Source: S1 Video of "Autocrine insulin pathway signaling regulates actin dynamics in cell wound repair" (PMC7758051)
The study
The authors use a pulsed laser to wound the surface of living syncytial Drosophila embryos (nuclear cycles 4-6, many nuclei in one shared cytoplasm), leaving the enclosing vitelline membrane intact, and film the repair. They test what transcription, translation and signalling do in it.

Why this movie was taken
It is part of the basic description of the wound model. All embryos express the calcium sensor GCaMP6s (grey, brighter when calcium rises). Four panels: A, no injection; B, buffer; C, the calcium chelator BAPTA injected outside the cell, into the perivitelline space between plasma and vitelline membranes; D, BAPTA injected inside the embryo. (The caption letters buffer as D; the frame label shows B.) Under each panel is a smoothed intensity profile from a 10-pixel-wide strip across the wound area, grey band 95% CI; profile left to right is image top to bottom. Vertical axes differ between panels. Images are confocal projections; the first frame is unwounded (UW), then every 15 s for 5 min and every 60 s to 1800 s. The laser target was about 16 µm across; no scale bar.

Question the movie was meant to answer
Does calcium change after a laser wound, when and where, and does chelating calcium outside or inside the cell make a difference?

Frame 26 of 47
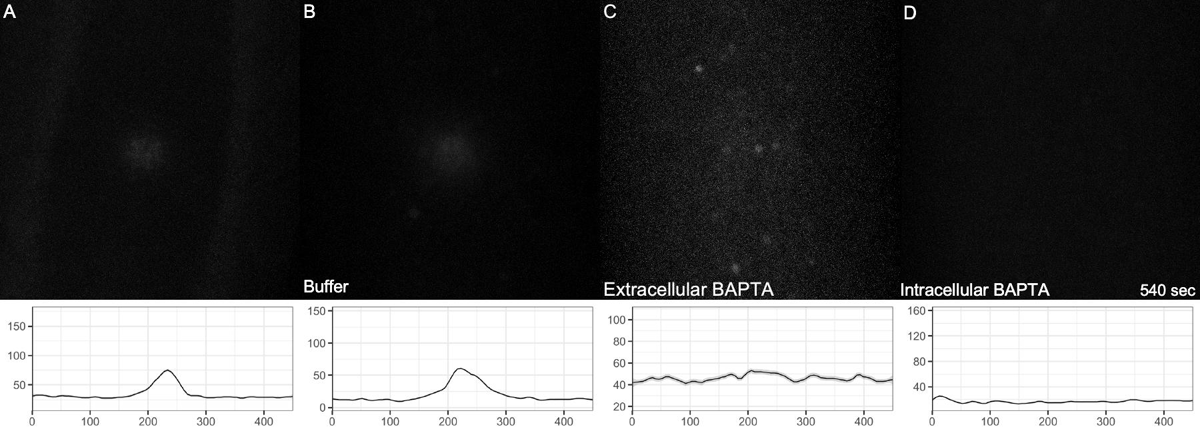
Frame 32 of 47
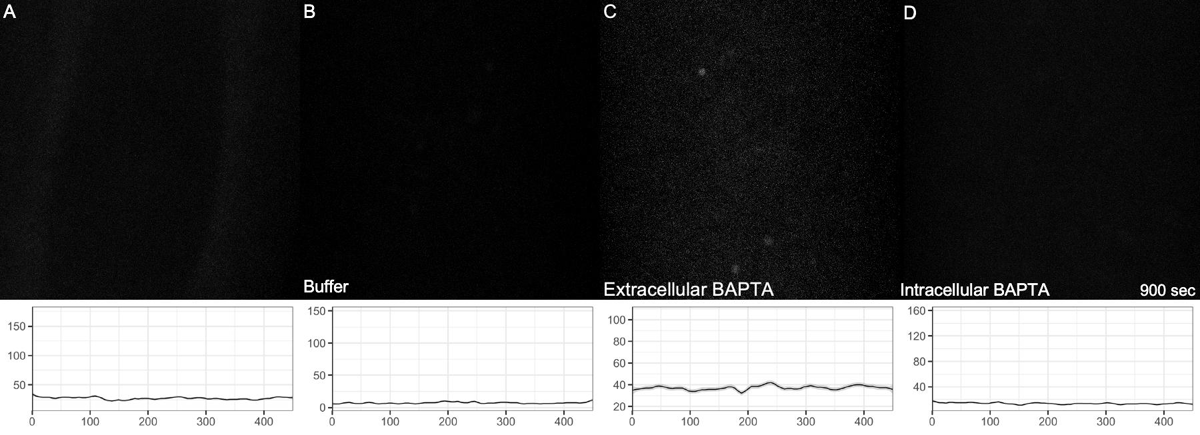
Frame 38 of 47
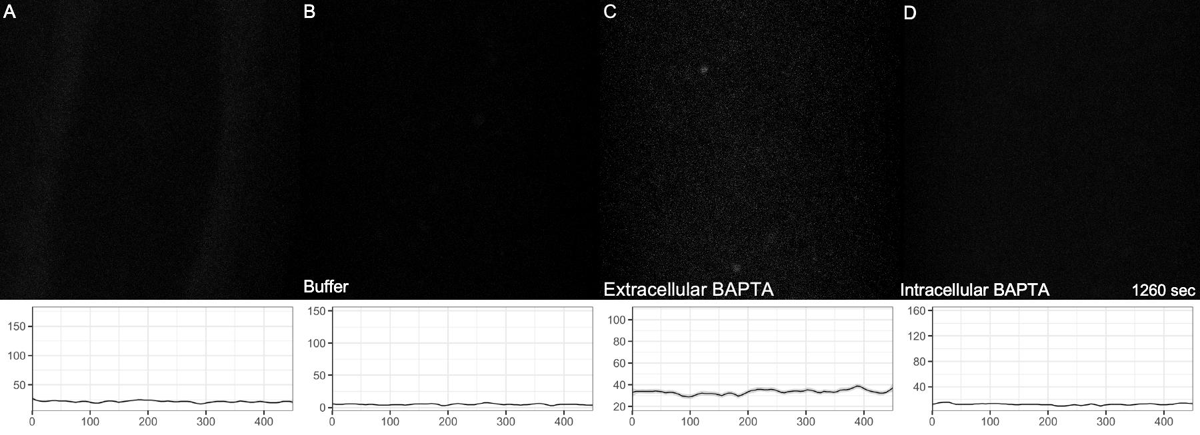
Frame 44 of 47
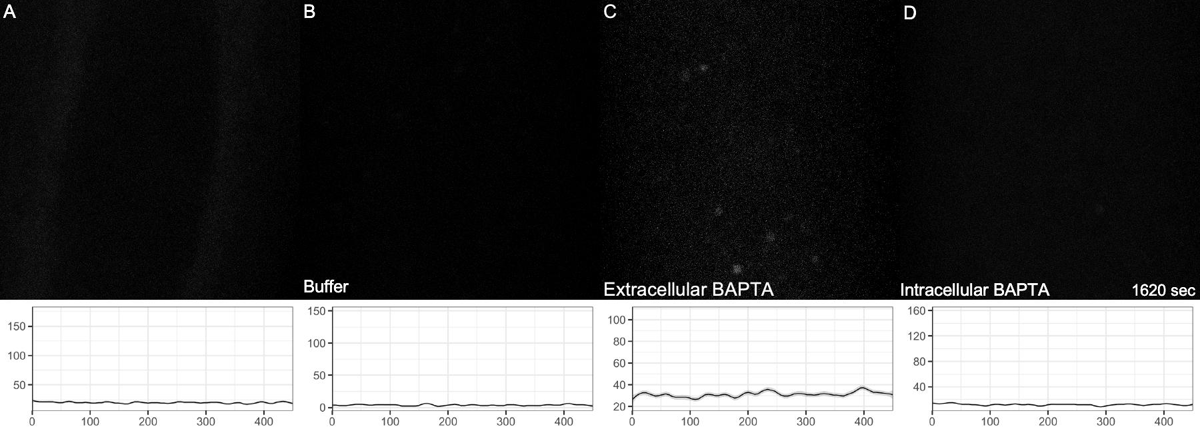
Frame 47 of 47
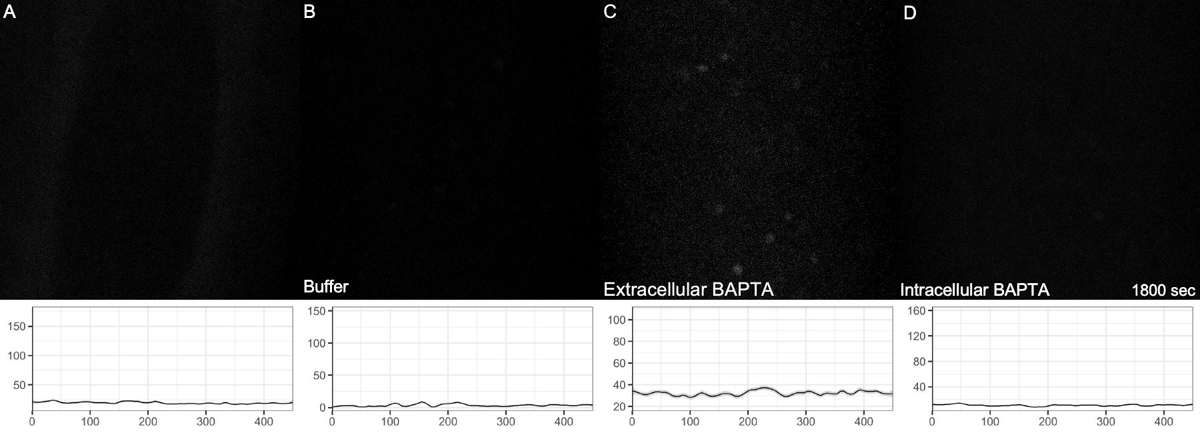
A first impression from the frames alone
Yolk granules on both sides of the healed wound shuttle back and forth together over minutes, suggesting a cell-cycle-linked cytoplasmic flow. Seen: after calcium has cleared, a granule on each side of the wound moves one way from about 840 to 1080 s, reverses until 1260-1320 s, then runs back faster by 1440 s. By eye the last stroke is roughly one wound-disc diameter, and both granules reverse together, so this is bulk motion rather than random drift. One granule also shows a smaller excursion near 540-660 s. Known: syncytial Drosophila embryos have cytoplasmic flows coupled to cortical contraction and the nuclear cycle, and these early cycles last several minutes. Inference: a wounded, sealed embryo may resume or continue its flow cycle. The notes call these granules merely drifting. The motion could also explain when granules enter and leave the strip and late ripples in the profile. The granules are dim and tracked by eye, and stage movement is possible.

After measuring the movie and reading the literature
Granules slosh back and forth after wound heals
In one fly embryo, after the wound has sealed and its calcium signal has faded, specks beneath the surface sweep back and forth along the egg together over about 8-9 minutes, most likely the normal stirring already known for embryos of this age.

What could not be tested comes first: these films contain no nuclear marker, no unwounded time lapse and, in the buffer panel, no fixed mark along the egg's long axis. The cause of the motion is therefore inferred.

The motion is real. Once the calcium glow fades in the buffer embryo, five of five followed granules, lying on both sides of the old wound, move as one along the egg: about 5 µm one way by 1080 s, 8 µm back by 1320 s, then 12 µm the first way by 1440 s (scale from Fig 1). The first reader's timing holds, but the last stroke continues to 1620 s, about 40 µm in all, before reversing again. Only one of four embryos in this movie shows it: extracellular-BAPTA granules stay still, the uninjected panel has no late granules to judge, and the intracellular-BAPTA panel is too dim.

Pure stage drift fails. In each stroke displacement changes linearly with position along the egg, and the deviation from rigid motion (3.9 px) drops to 0.99 px once a uniform stretch is allowed. Rolling or tilting of the embryo is harder to exclude. The smaller movement at 540-660 s is sideways and shared by the wound glow, so it may be drift.

In the paper's actin movies 10 of 28 embryos reverse by more than 12 px, two of them weakly, with at least one in each of four movies; 18 do not. Local shear there is mixed, and my earlier maximum-shear measure also fires in still embryos, so flow is well supported in the granule embryo and only plausible in the others.

The simplest reading is the stirring of cycle 4-6 embryos, driven by cortical contraction once per cycle (PMC10645513). Axis, speed (0.23 against 0.3 µm/s) and spacing (8-9 min against about 10 min cycles) fit. Against a simple cell-cycle clock, the one puromycin embryo reverses every 3-4 min, while the one cycloheximide embryo does not reverse; its first swing was rigid, so it proves little.

The passages and figures of the source examined do not report the motion; Fig 1 shows only two time points, and the actin kymographs in Figs 3, 4, 6, 8 and S1 look straight. What remains new is modest: this kind of motion is present in a healed embryo. It is a practical caution for fixed-strip profiles after about 10 min rather than a discovery.

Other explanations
1. Stage drift as the sole cause: about 4%. For: shared motion, no y landmark, rigid first excursion in the puromycin embryo. Against: linear stretch, 3.9 vs 0.99 px residual. A drift component added to flow is possible.
2. Contents rolling or sliding inside the vitelline membrane, or a tilt/depth change mimicking stretch: about 10%. For: the puromycin wound patch travels with its cortex (y 148 -> 111 -> 157 px); edges shift in some embryos. Against: stretch tracks the displacement phase and reverses with it. Cannot be fully excluded from projections.
3. Wound- or injection-triggered motion: about 7%. For: all filmed embryos are wounded. Against: published in unwounded embryos; not seen in most wounded embryos (18 of 28). Needs an unwounded control that is not in the data.
4. Random drift or mistaken identity: below 1% through frame 41.

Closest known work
PMC10645513 (opened) is nearest: models cortex-driven flow along the AP axis in Drosophila cycles 4-6 from Deneke et al. 2019 data, with one large contraction peak per cycle and 0.3 µm/s at cycle 6. Same: stage, axis, speed range, recurrence. Different: unwounded, nuclei followed, cycle known.
PMC9259616 (opened) describes pulsed flows coupled to synchronous divisions in D. melanogaster as prior knowledge.
PMC3616919 (abstract only): first divisions synchronous, under 10 min. Deneke 2019 itself was not available and not opened.
What is left as new: only that such motion is present in wounded, healed embryos; nothing on that turned up in the searches.

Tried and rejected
- Maximum top-bottom shear as proof of flow in the actin movies: rejected, since nearly still embryos also give 12-15 px maxima (ImpL2, GstD2). The median test is mixed: large steps exceed small steps clearly in buffer (5.5 vs 2.5), Egfr, jbug, InR, FoxO, but barely in S3 control (3.5 vs 3.0) and not in Inx3 or nullo.
- B-D synchrony: r=0.95 in frames 35-41 but 0.43 over the wider window, D near noise. Panels do not match each other (peak correlation 0.15 or less).
- Fixed background landmark in B: none (0.01-0.04), found in A and C.
- Actin-embryo edges as drift reference: inconclusive.
- Registration positive control recovered an imposed (7,-5) px shift.

